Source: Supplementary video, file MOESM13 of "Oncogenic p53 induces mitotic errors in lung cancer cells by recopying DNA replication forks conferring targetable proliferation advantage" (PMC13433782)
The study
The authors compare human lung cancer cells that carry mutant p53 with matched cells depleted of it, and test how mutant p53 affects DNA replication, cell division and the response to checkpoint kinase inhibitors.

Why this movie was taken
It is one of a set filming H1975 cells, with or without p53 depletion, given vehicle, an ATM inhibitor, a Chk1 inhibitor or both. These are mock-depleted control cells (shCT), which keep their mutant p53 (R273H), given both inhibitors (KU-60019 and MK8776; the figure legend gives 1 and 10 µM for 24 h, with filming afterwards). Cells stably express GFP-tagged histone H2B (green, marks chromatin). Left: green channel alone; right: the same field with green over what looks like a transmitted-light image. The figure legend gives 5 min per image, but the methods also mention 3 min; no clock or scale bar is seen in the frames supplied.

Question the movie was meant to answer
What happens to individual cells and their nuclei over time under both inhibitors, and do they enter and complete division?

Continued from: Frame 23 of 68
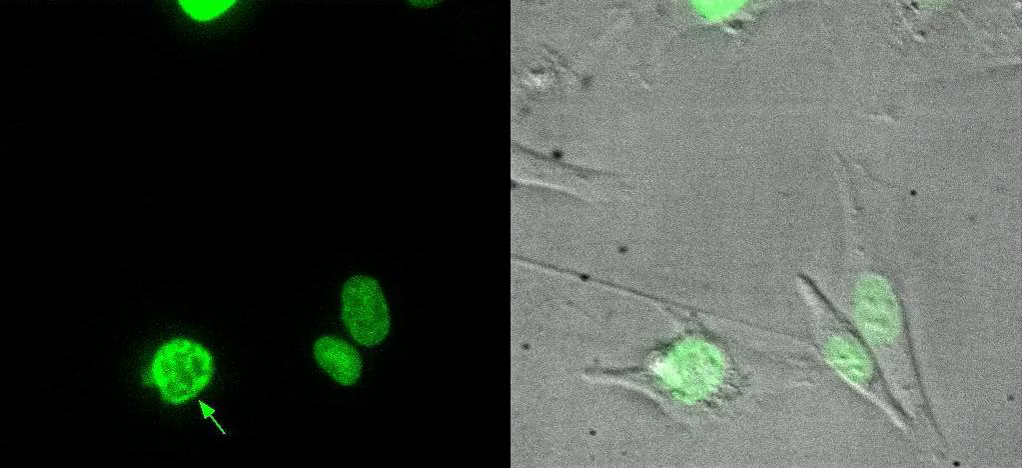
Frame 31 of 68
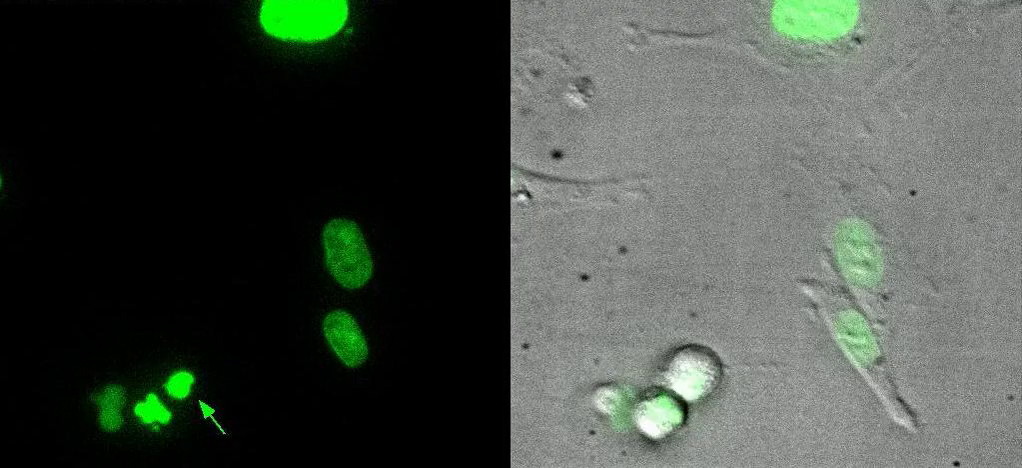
The large lower cell has gone through mitosis and divided in two, which confirms prophase and rules out apoptosis or simple retraction at that step. The cell rounded up as its nucleus gave way to clustered chromosomes, with several still lying outside the main group. These gathered into an uneven plate within a frame, the plate held for about three frames, and then the chromosomes separated into two masses as the cell furrowed. Plates in the vehicle-treated movie lasted about one to three frames, so this one shows neither a checkpoint arrest nor an obviously shortened metaphase. The inhibitors therefore did not block entry, alignment or separation here.

Its fidelity is less certain. A small chromosome body sat just off the early plate, at the tip of the authors' arrow, and was no longer separate a frame later, so it probably joined late. Anaphase itself falls between frames; no bridge is visible afterwards, but the lower mass first appeared forked, with an arm towards its sister.

The dying remnant stayed outside the rounded mitotic cell as a pale refractile body, which favours surface attachment over complete uptake. The dim, two-lobed H2B body now at that place is probably this remnant in focus again, though expelled chromatin is possible.

The very bright cell has migrated back, still in interphase, with one speck visible; the spindle cell and its neighbour also remain undivided.

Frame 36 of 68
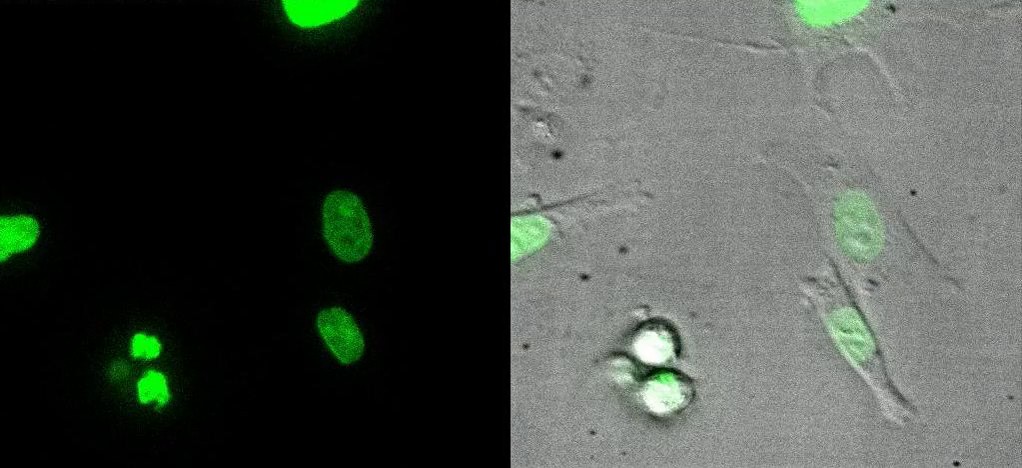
The daughters are out of mitosis in number but not yet back to normal interphase form. The lower one flattened and began to spread soon after division, as cells do when CDK1 activity falls and adhesions re-form, but it has now rounded up again, while its sister never visibly spread. This reversal could be a passing cortical contraction or early trouble such as apoptosis; the chromatin has not fragmented, so death is not shown.

Their H2B-GFP broadened somewhat, most clearly in the lower daughter, but remains bright and lobed, with a small tail on the lower mass and a cleft in the upper. Nuclei re-forming around poorly gathered or missegregated chromosomes would look like this, although early G1 nuclei can be irregular too. No bridge joins them.

The dim H2B body has shrunk and faded beside them, consistent with the dying remnant breaking down or leaving focus. An interphase cell has migrated in from the left edge, and the spindle cell and its neighbour remain undivided.

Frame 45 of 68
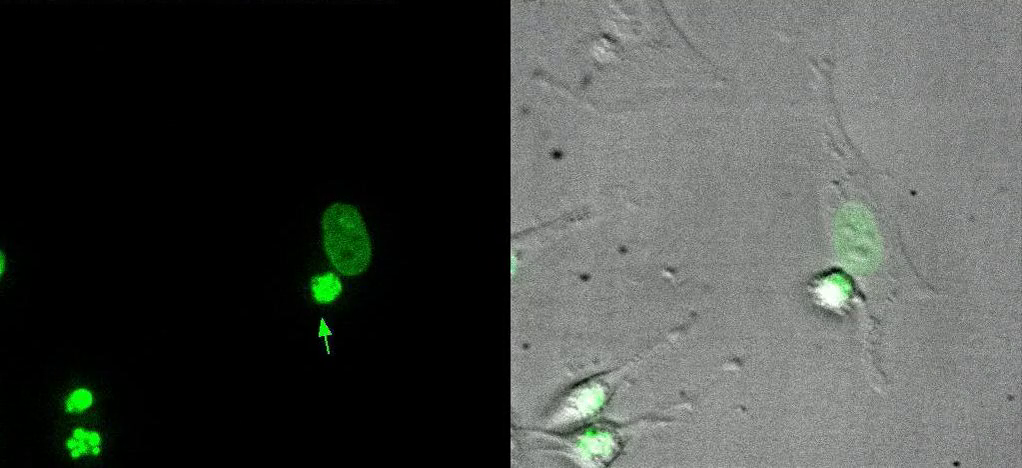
The daughters are failing to rebuild normal G1 nuclei. The lower one's H2B-GFP mass first opened a cleft, then resolved into a rosette of dense, rounded beads, while its sister went from two lobes to a compact oval with a small bump. Neither has loosened: since just after separation the sister's chromatin area has fallen by about a fifth and the lower one's has not grown. In the vehicle-treated movie, one pair of daughters nearly doubled its combined chromatin area within about seven frames and dimmed as it decondensed. This favours apoptotic condensation and fragmentation. Both cells spread and grew long processes meanwhile, so they are still adherent, and nuclear envelopes around scattered chromosome groups after faulty segregation remain possible.

The spindle cell, still elongated and in interphase two frames ago, has abruptly rounded up, leaving a thin strand behind. Its H2B-GFP coarsened and brightened in one frame, then packed into a small, knobbly mass, marked by the authors' arrow. The small, ragged-edged cell body suits apoptosis better than the large, smooth sphere of the earlier mitosis, but prometaphase stays open until a plate or fragments appear. Its neighbour remains in interphase.

The dying remnant left the daughters' side early in this interval. For one frame a dim H2B body with a similar refractile cap lay well clear of them, so it probably detached and floated off.

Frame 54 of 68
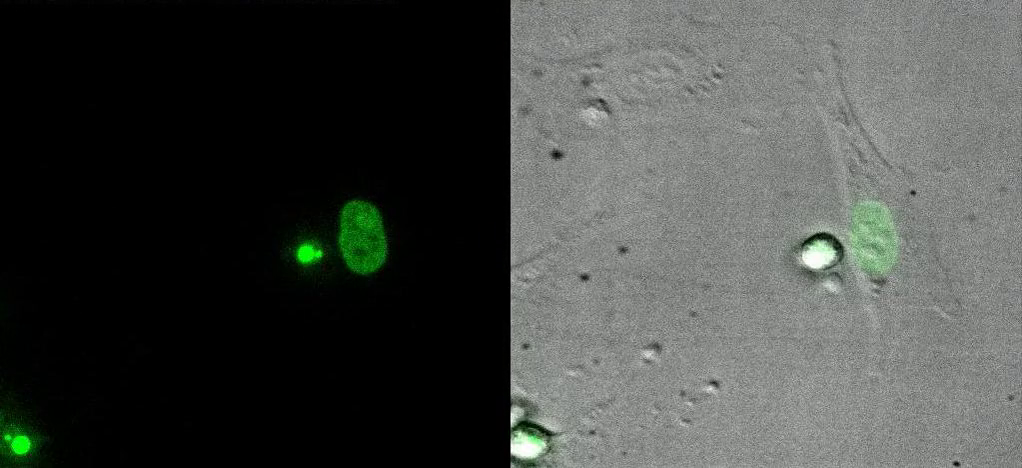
The spindle cell is dying, most likely by apoptosis. Its H2B-GFP mass quickly broke into smooth, rounded beads while its edge blebbed; the beads then drew together into one dense ball with a small satellite, and the cell shrank to a smooth, refractile sphere. No plate or separation appeared, which weighs against prometaphase. Caspase-driven chromatin condensation and nuclear breakdown, with ROCK-driven contraction, would produce this, though neither was measured. In other human cells, losing Chk1 during replication stress triggers p53-independent, caspase-3 apoptosis (PMC2607051), so death from interphase is plausible; a brief, failed mitosis beforehand cannot be excluded.

The upper daughter follows a similar course: its compact chromatin became a round ball with a separate speck, and the cell lost its long processes and rounded up. The lower daughter's beaded chromatin left view unresolved, but its likeness to the spindle cell's beads supports apoptotic fragmentation. Division was therefore probably completed but not survived by at least one daughter; missegregation or unrepaired replication damage could be why.

The spindle cell's neighbour stays spread in interphase, so death is not uniform.

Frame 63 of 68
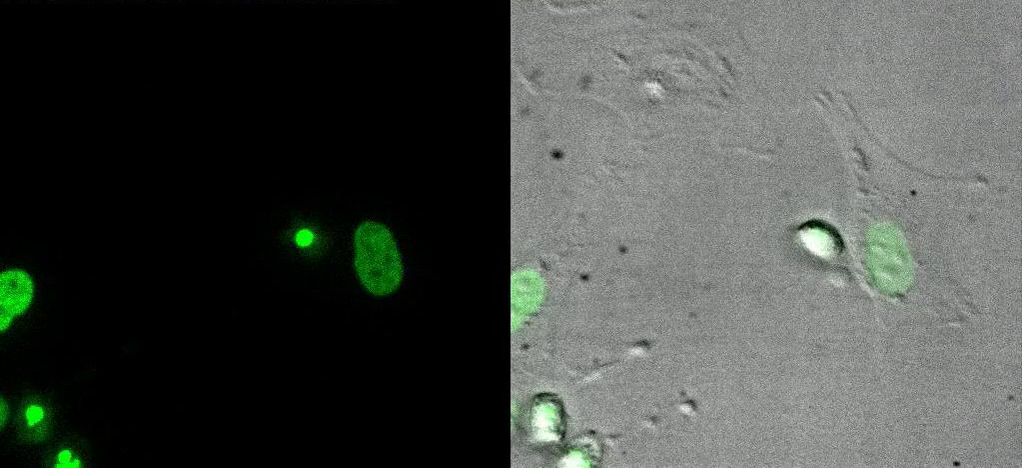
The deaths hold: no dying cell has recovered, and both daughters of the division now probably share that fate. The upper daughter's H2B-GFP remains a dense ball in a shrunken, refractile body. A second refractile cell with a cluster of dense, rounded beads has come into view just below it. This is probably the lower daughter returning, because the place and beaded pattern match, but it was out of view in between. If so, its beads have persisted without ever loosening into a nucleus, as apoptotic fragments would.

The spindle cell's satellite swung round its main chromatin ball, drew closer and is no longer distinct; it may have fused, or lie behind it. The corpse has gone from round to oval against its neighbour, perhaps pressed by it, with no sign of engulfment.

That neighbour keeps a smooth interphase nucleus. Another interphase cell has migrated in from the left edge with a deeply notched nucleus, perhaps the notched one seen earlier. Survivors thus remain spread and motile, and none has visibly entered mitosis.

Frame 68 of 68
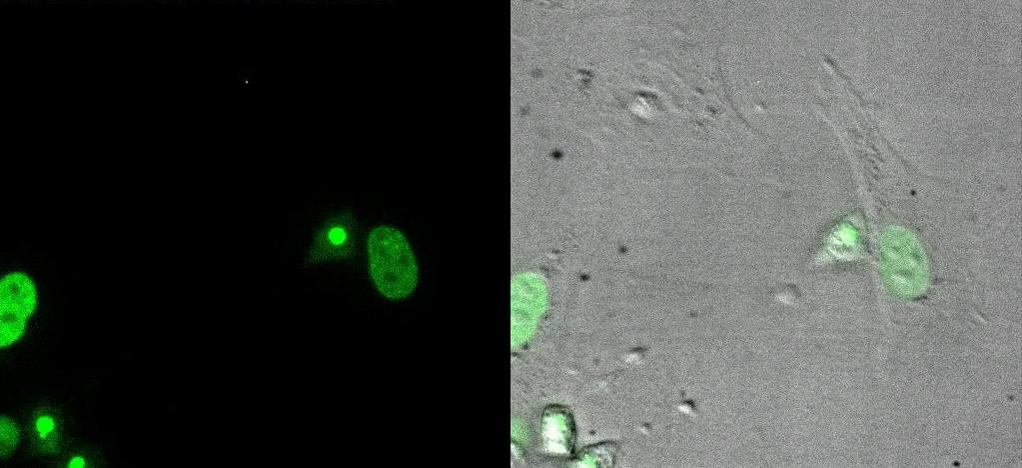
The spindle cell's corpse has changed shape without any recovery of its chromatin. Over about two frames its compact, refractile body loosened into a flatter, angular one against its neighbour and drew away from a small pale body that had lain beside it since it shrank, perhaps a shed bleb. The H2B-GFP ball stays dense and round, while dim signal now outlines the cell body, probably histone released from chromatin or spread into a thinner cytoplasm. Collapse late in apoptosis, or stretching by the migrating neighbour, fits; brief re-spreading is not excluded.

The presumed daughters remain dense and refractile, the lower one partly out of view, supporting death of both. The neighbour and left-edge cells keep uncondensed chromatin, the latter's notched nucleus now clearly bilobed.

In this field, then, dual inhibition permitted one visible mitosis and separation, but probably no lasting daughters. The spindle cell died without a visible division, while others survived in interphase. Whether mutant p53 matters needs comparison with the p53-depleted cells.

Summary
H1975 cells with mutant p53, given ATM and Chk1 inhibitors, mostly stayed in interphase and kept migrating while a minority divided or died. Blocking Chk1 should release CDK1 and origin firing, and ATM inhibition should weaken the break response, though neither was measured here. Times assume 5 min per frame, but gaps are probably longer: in the vehicle movie one cell passes from an intact condensing nucleus to anaphase in two frames, whereas mitosis averages about 30 min in A549 lung cancer cells and 50 in HeLa (PMC3180452).

One cell's chromatin collapsed by frame 2 (5 min), and its remnant clung to the large lower cell. That cell condensed its chromatin in prophase (frame 23, 110 min), rounded up, held an uneven plate for about three frames (27–29, 130–140 min) and had separated into two masses by frame 30 (145 min). The daughters spread, the lower one rounding again in between, but their chromatin stayed dense, one beaded and one compact (frames 36–45, 175–220 min). The spindle cell rounded abruptly at frame 44 (215 min), and its chromatin beaded and then balled by frame 54 (265 min). The upper daughter also shrank, and the lower probably died. At frame 68 (335 min), the spindle cell's neighbour and a left-edge cell remained in interphase.

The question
The movie answers this partly. Under both inhibitors, at least one cell entered mitosis and split into two (frames 23–31), so neither entry nor separation was blocked outright. One chromosome body lay briefly off its plate, fidelity was not resolved, and the daughters probably did not survive (frames 36–68), although the lower one left view for a time. Their chromatin shrank or stayed compact over about 15 frames; in the vehicle movie, followed daughters decondensed within several frames. The spindle cell died with no visible plate or division (frames 44–68), and other cells stayed in interphase. One division in a small field, with cells moving in and out, cannot give rates. The contrast with vehicle fits a drug effect but rests on few cells, and a role for mutant p53 needs counts in the p53-depleted movies.

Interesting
The very bright cell carried two H2B-positive specks that moved with it (frames 4–13), and one was still visible at frame 31. Similar specks accompany very bright nuclei in the vehicle movie, so they need no drug; earlier faulty divisions or high reporter expression could explain them. I am moderately confident that they belong to this cell, less so about their nature. Lamin B, centromere and γH2AX staining, with filming from drug addition, would test this.

Death followed apparently complete division in one lineage, but came without visible division in the spindle cell. The drugs might therefore kill by two routes, through missegregation or through S-phase damage; in other cells Chk1 loss causes p53-independent apoptosis under replication stress (PMC2607051). Confidence is low with so few cells. PCNA or FUCCI and caspase-3 reporters, filmed at shorter intervals, would show cell-cycle stage and timing.

The first dying remnant crossed its neighbour's nucleus in both directions (frames 9–23). It then lay outside the cell when that cell rounded for mitosis, and probably floated off at frame 37. This favours surface transport over lasting uptake by a cancer cell, but the mechanism is uncertain. Confocal stacks with a membrane dye and a pH-sensitive corpse label would distinguish them.

